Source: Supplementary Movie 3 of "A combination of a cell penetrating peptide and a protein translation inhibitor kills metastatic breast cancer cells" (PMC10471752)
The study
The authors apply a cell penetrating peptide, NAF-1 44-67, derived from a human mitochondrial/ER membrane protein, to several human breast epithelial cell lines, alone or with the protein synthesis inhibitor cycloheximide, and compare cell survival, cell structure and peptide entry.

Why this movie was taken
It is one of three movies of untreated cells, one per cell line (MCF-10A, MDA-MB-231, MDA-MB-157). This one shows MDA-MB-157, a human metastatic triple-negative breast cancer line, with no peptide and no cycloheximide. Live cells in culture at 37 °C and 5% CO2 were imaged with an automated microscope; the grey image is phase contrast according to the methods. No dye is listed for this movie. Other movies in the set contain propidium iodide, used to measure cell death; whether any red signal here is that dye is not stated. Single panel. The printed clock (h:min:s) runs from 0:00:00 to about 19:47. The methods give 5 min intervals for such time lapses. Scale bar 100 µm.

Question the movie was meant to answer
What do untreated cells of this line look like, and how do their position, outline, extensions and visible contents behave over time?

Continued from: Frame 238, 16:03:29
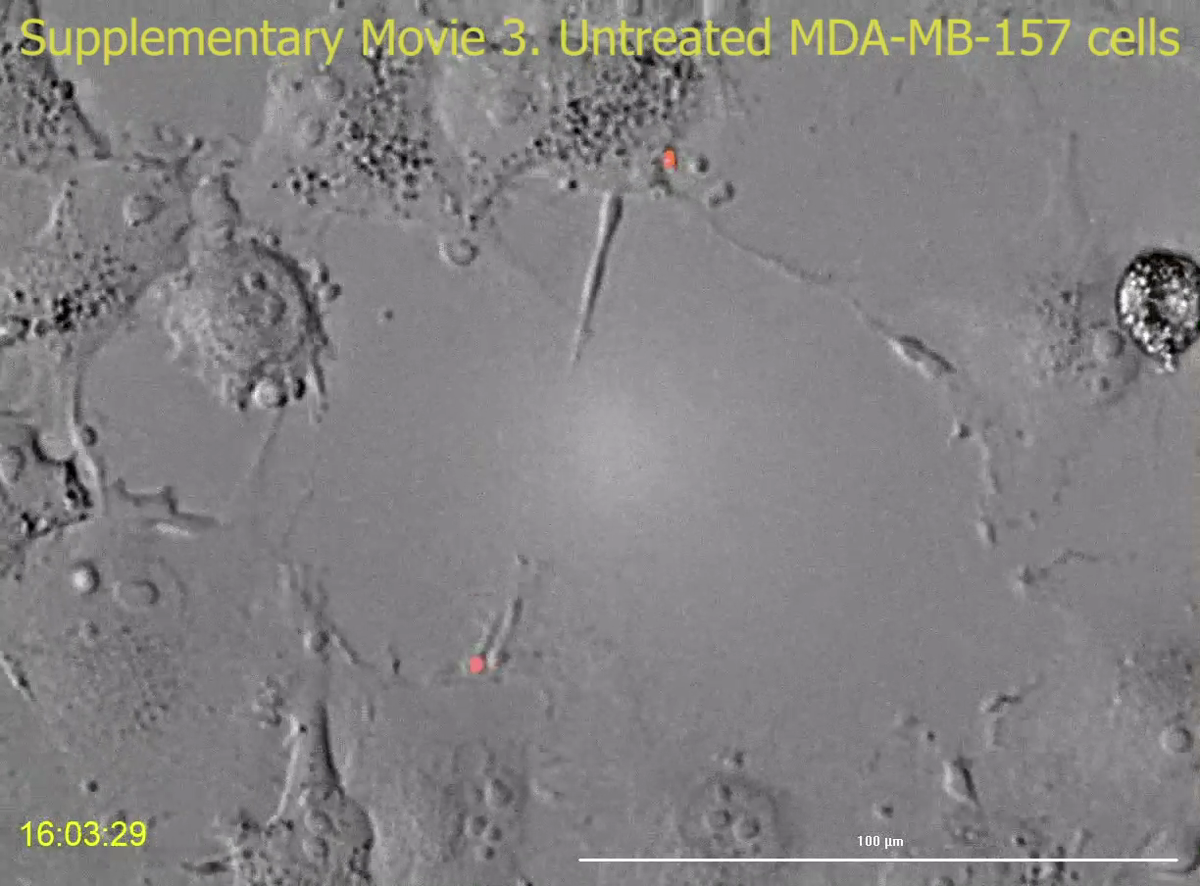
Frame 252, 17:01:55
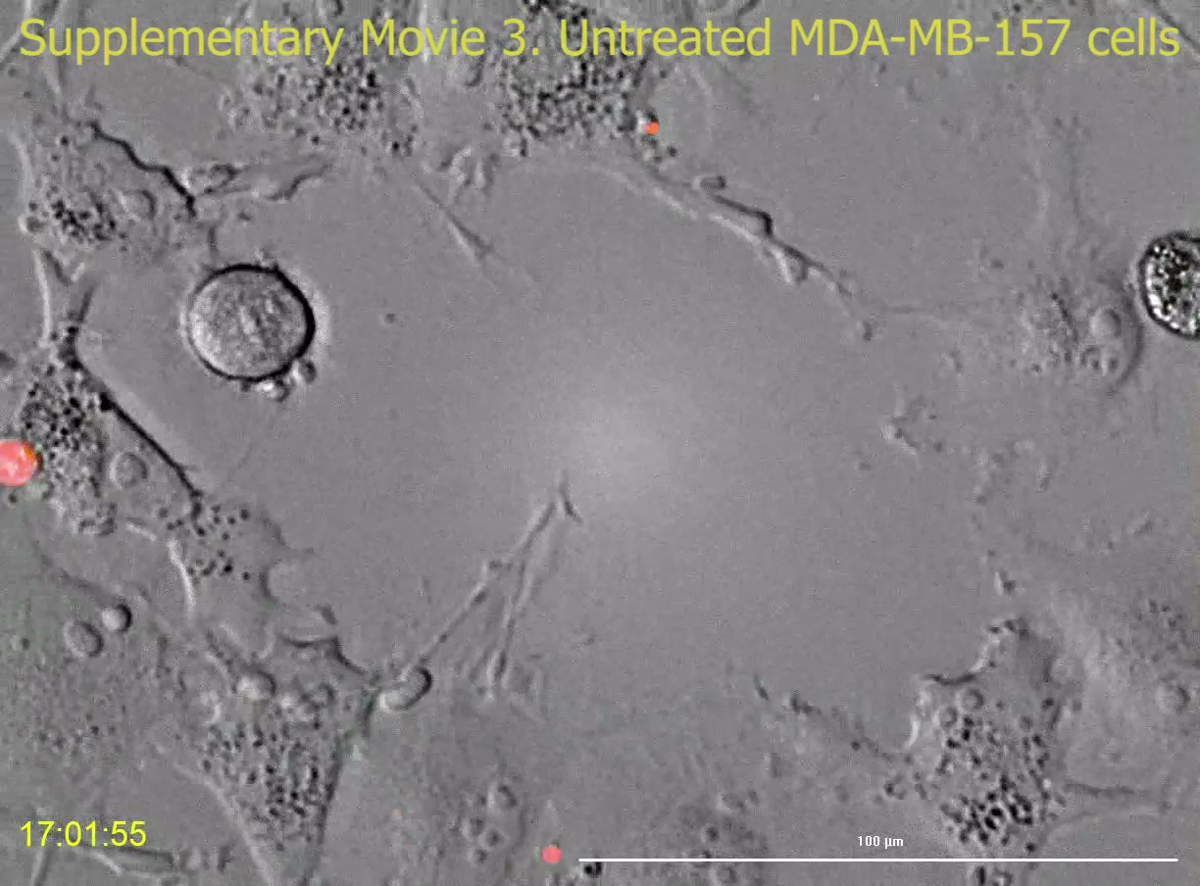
The compact two-nucleolus cell rounds up, possibly to enter mitosis. Its ragged margin withdraws from 16:13, and by 16:32 it is a smooth sphere, about 21 µm across at 17:02, leaving a thin strand to the substrate. Cortical actomyosin tension with reduced adhesion would do this. Other cells dismantle their adhesions, round up and retract before dividing (PMC6122981), but a partial loss of adhesion alone can also round an interphase cell (PMC10165398). Bright spots and streaks persist inside it, so the nucleus may still be whole; a faint central bar at 17:02 looks no different from these and is not good evidence of a metaphase plate. Detachment or early death remain possible without separation.

The right-hand cell's stalk is gone by 16:32. Its other tether now yields too: the swelling moves over 20 µm inward and the near part thickens, as if cytoplasm flows home.

Granular cells enter from the left and lower margins and spread; the left one draws its edge taut between anchored corners. Beside it is a red body at least 7 µm wide, partly outside the field, large enough to be a condensed dead nucleus if stained by propidium iodide; the spread cell's own nucleus is unstained.

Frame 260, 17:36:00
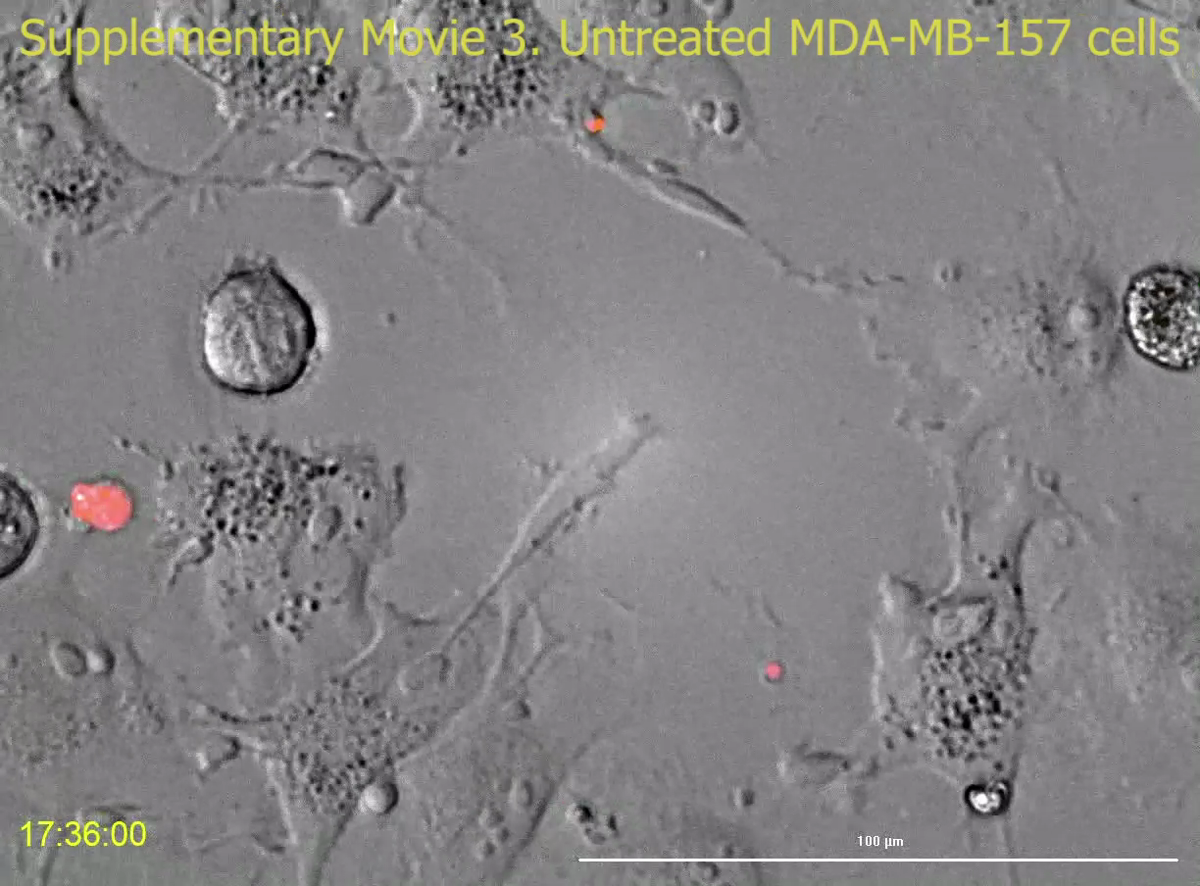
The left granular cell turns stored tension into rapid movement. By 17:06 its straight upper edge has lost an anchored corner and bulges into a granule-lined lamella. Its link with the lower-left cell thins and parts by 17:21; over the next ten minutes the nucleus moves nearly 20 µm, contributing to a net shift of about 33 µm. Rear adhesions probably gave way, letting the body recoil toward its new front. It touches the lower-left cell again by 17:31.

The red body, now visibly lobed, is drawn about 9 µm after the cell between 17:21 and 17:31, then left behind: probably a separate corpse that had stuck to its rear, if this is propidium iodide.

The rounded cell remains undivided and its nucleus is still organised: one to three bright, nucleolus-like spots, the largest about 2 µm across, stand out from 17:07 to 17:31. At 17:36 they are gone and lengthwise streaks take their place. Nucleoli disassemble in prophase, so mitotic entry is now the likeliest reading.

The lower-right cell extends a broad arm by 17:21, then narrows it while advancing about 10 µm. The lower-left cell's process is reshaped repeatedly, and its tip advances about 18 µm overall.

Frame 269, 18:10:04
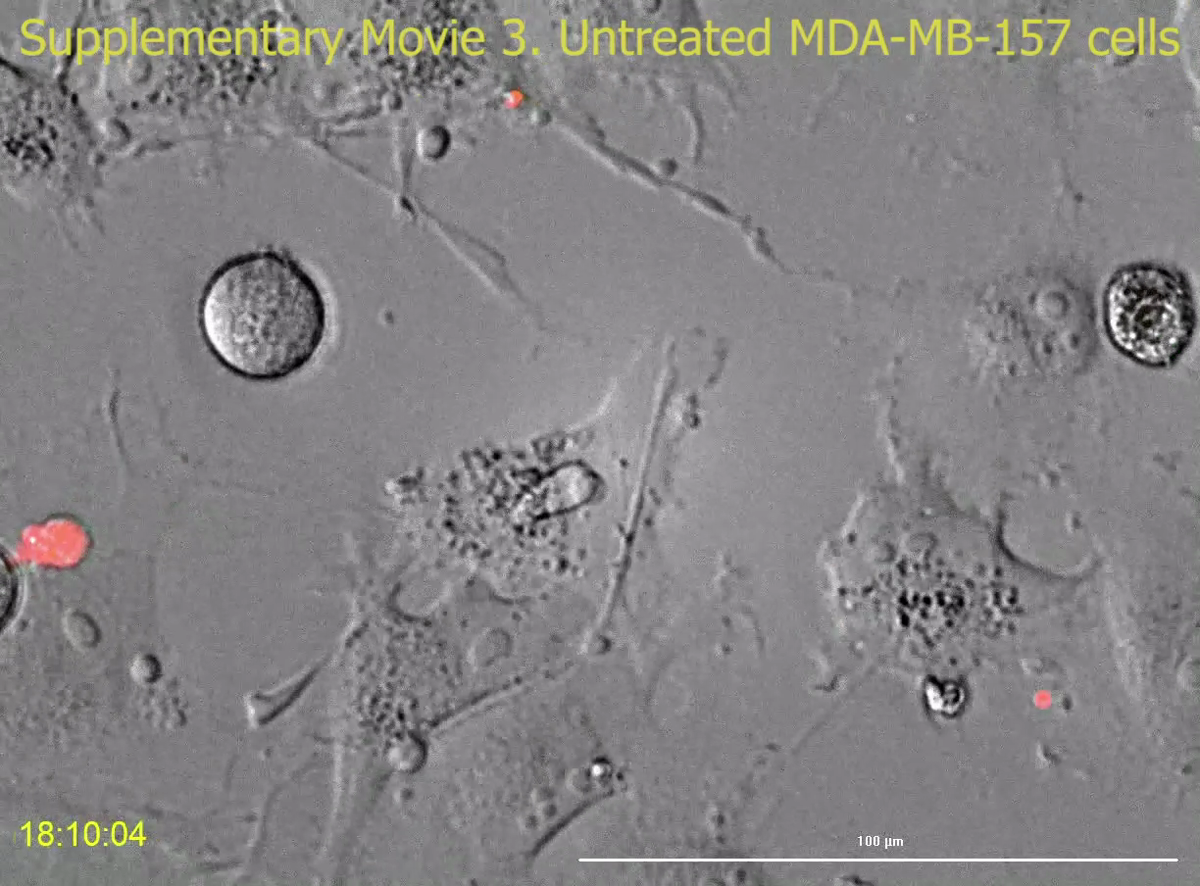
The left granular cell turns its earlier release into sustained migration. Its clear oval, probably the nucleus, travels about 40 µm over these 34 minutes. A ruffled front precedes it at 17:45, and a club-shaped arm reaches farther by 18:00 before the body follows. This persistence points to renewed actin-driven protrusion, because elastic recoil alone should fade quickly.

The lower-left cell's process thins at its base but stays straight and anchored, now joined to the body by a strand. The lower-right cell loses both upward arms by 17:55, then spreads a lamella while its granules advance about 18 µm.

The rounded cell becomes a more regular sphere, about 21 µm across, and its streaks vanish by 17:45, leaving an evenly granular interior. With the nucleolus-like spots already gone, nuclear-envelope breakdown is the likely cause, but no plate or furrow confirms mitosis.

The small red body moves over 40 µm in ten minutes, then passes the lower-right cell without staining it, which favours drifting debris. The larger one closes on the round cell at the left margin, perhaps by adhesion.

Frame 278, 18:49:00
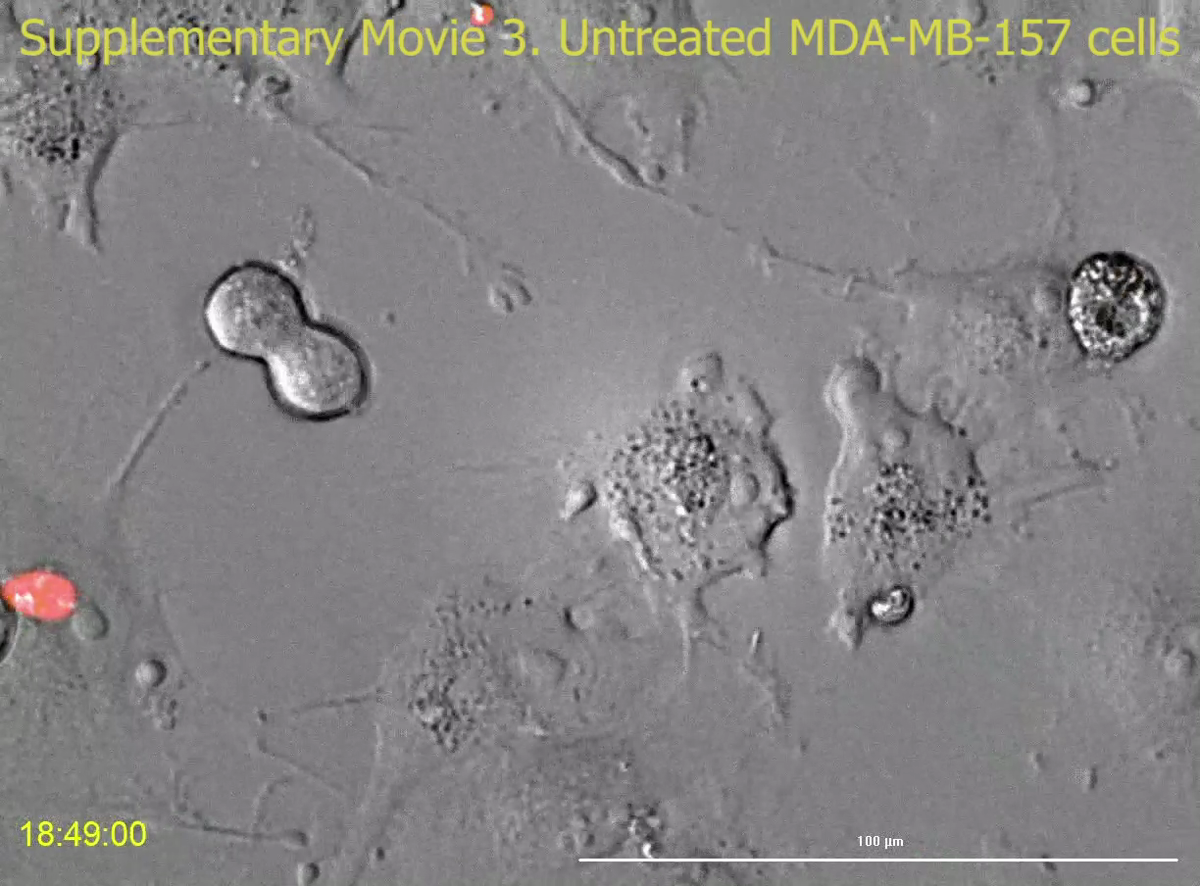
The rounded cell is dividing, which confirms that its rounding was mitotic and rules out simple detachment or early death. It is still a sphere at 18:34, looks slightly oval at 18:44, and five minutes later is a dumbbell about 30 µm long with a waist near 9 µm. The speed fits an actomyosin ring tightening between chromosome sets already pulled apart, though the chromosomes are not visible. Its lobes, each about 16 µm wide, are nearly equal, as in the earlier divisions. It has been round for over two hours, but its nucleolus-like spots disappeared only about 65–75 minutes ago, so roughly the first hour of rounding came before nuclear disassembly rather than in a stalled mitosis. The flat cell at the left margin meanwhile sends a process to its edge, perhaps along its old retraction fibres.

The left granular cell carries its nucleus another 30 µm or so and leaves the lower-left cell, which loses its long straight process and flattens. The lower-right cell extends an arm upward, then shortens it as its granules advance about 18 µm. The unstained refractile body at its rear travels with it, so it is probably attached, while the small red body drifts to the lower margin and is gone by 18:44.

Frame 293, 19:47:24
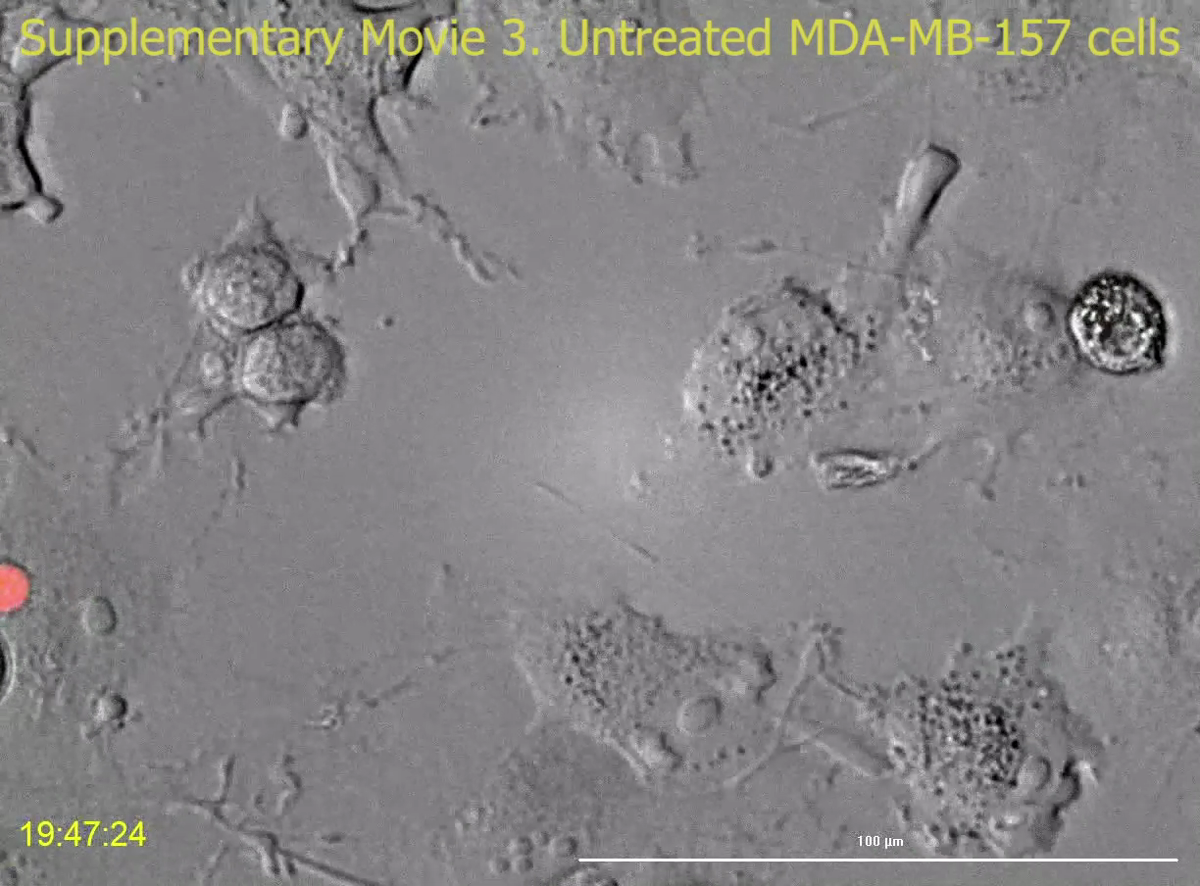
The mitotic cell completes its furrow and its daughters begin to reattach. By 18:58 two spheres barely touch; they stay round until about 19:13. The upper one sprouts blebs and a ragged margin by 19:27, and by 19:47 both have pointed protrusions, one group near the parent's old strand to the substrate. Retraction fibres guide respreading in other cells and may do so here; abscission cannot be seen.

The left granular cell migrates fastest, carrying its nucleus almost 70 µm, including about 20 µm downward between 18:58 and 19:08. Strands link it to both neighbours by 19:27, then the upper link breaks and its remnants retract, as expected under tension. The lower-left cell advances roughly 28 µm.

The lower-right cell turns upper-left for about 30 µm, leaving a club-tipped stalk, probably a tether. Its refractile body lengthens and is left behind, so my inferred attachment was at most temporary.

The large red body slides partly out past the left edge without the adjacent flat cell's nucleus staining. Untreated cells thus remain motile and proliferating to the end.

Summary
MDA-MB-157 cells live here as single crawlers. They spread into thin sheets, extend processes and pull their bodies forward, probably by actin protrusion against adhesions that actomyosin contraction eventually breaks. During the first 25 minutes most hold their positions while granules rearrange and one long process is withdrawn. By 2:26 cell bodies are clearly migrating, often in bursts. One nucleus travels nearly 40 µm along its leading process between 8:16 and 10:47, and another covers almost 70 µm in the final hour. Three granular cells gather by 13:22 and separate by 15:05, so contact is temporary.

Cells also round up, and three divisions occur: the furrows show at 5:07, 9:24 and 18:49. The third cell can be followed as a flat, two-nucleolus crawler from the start until it rounds by 16:32. The second pair's site holds spread cytoplasm by 10:47, and the third pair has pointed protrusions at 19:47. No spread cell in view shows whole-nucleus red staining. Red bodies are few, and most look like debris or a separate corpse.

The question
The movie answers this clearly for shape and movement, but only partly for contents. Untreated cells are flat, irregular and very unequal in granule load, with visible nucleoli (0:00, 2:26). They shift by tens of micrometres over hours, and their outlines alternate between broad, tapered, compact and round. Extensions turn over faster than bodies, though some persist for hours as taut strands or stalks (8:16, 16:03). Granules form rings, arcs and clusters that rearrange within minutes to hours; from 7:57 to 8:11 the field is too defocused to follow them. Round daughters at 19:13 show that rounding alone is not death. Granule identity and the viability of unspread refractile cells remain unresolved. The red signal is probably propidium iodide: it resembles that in the paper's labelled propidium iodide movie, and the untreated MDA-MB-231 movie also shows sparse red bodies, but the dye is not stated. One field cannot give population rates.

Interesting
1. The third dividing cell is round by 16:32, yet nucleolus-like spots stay visible until 17:31 and vanish at 17:36; the furrow follows at 18:49. Rounding therefore precedes the visible nuclear change by about an hour. The second cell was also round for about two hours, the first for about 50 minutes. Early adhesion loss is a likely cause, since other cells dismantle adhesions before division (PMC6122981); imaging light could contribute. Live DNA, nuclear-envelope and paxillin labels across many cells, at several light doses, would test it.

2. Migrating cells leave beaded tethers and club-tipped stalks, some withdrawn separately and others apparently left behind (16:03, 19:47). Independent adhesion release is likely; shedding of migrasome-like membrane is speculative. Membrane and TSPAN4 labels, paxillin imaging and a myosin inhibitor would separate these.

3. A red particle, first seen at 6:38 among the right-hand cells, travels with one living granular cell from about 8:16 until both reach the field's edge near 18:49, beside small round bodies near its margin. If it is propidium iodide, the cell may be carrying a dead-cell fragment. Co-movement is clear, but whether the particle is stuck outside or engulfed is not. Confocal membrane imaging with a pH-sensitive label on dead-cell fragments would tell.

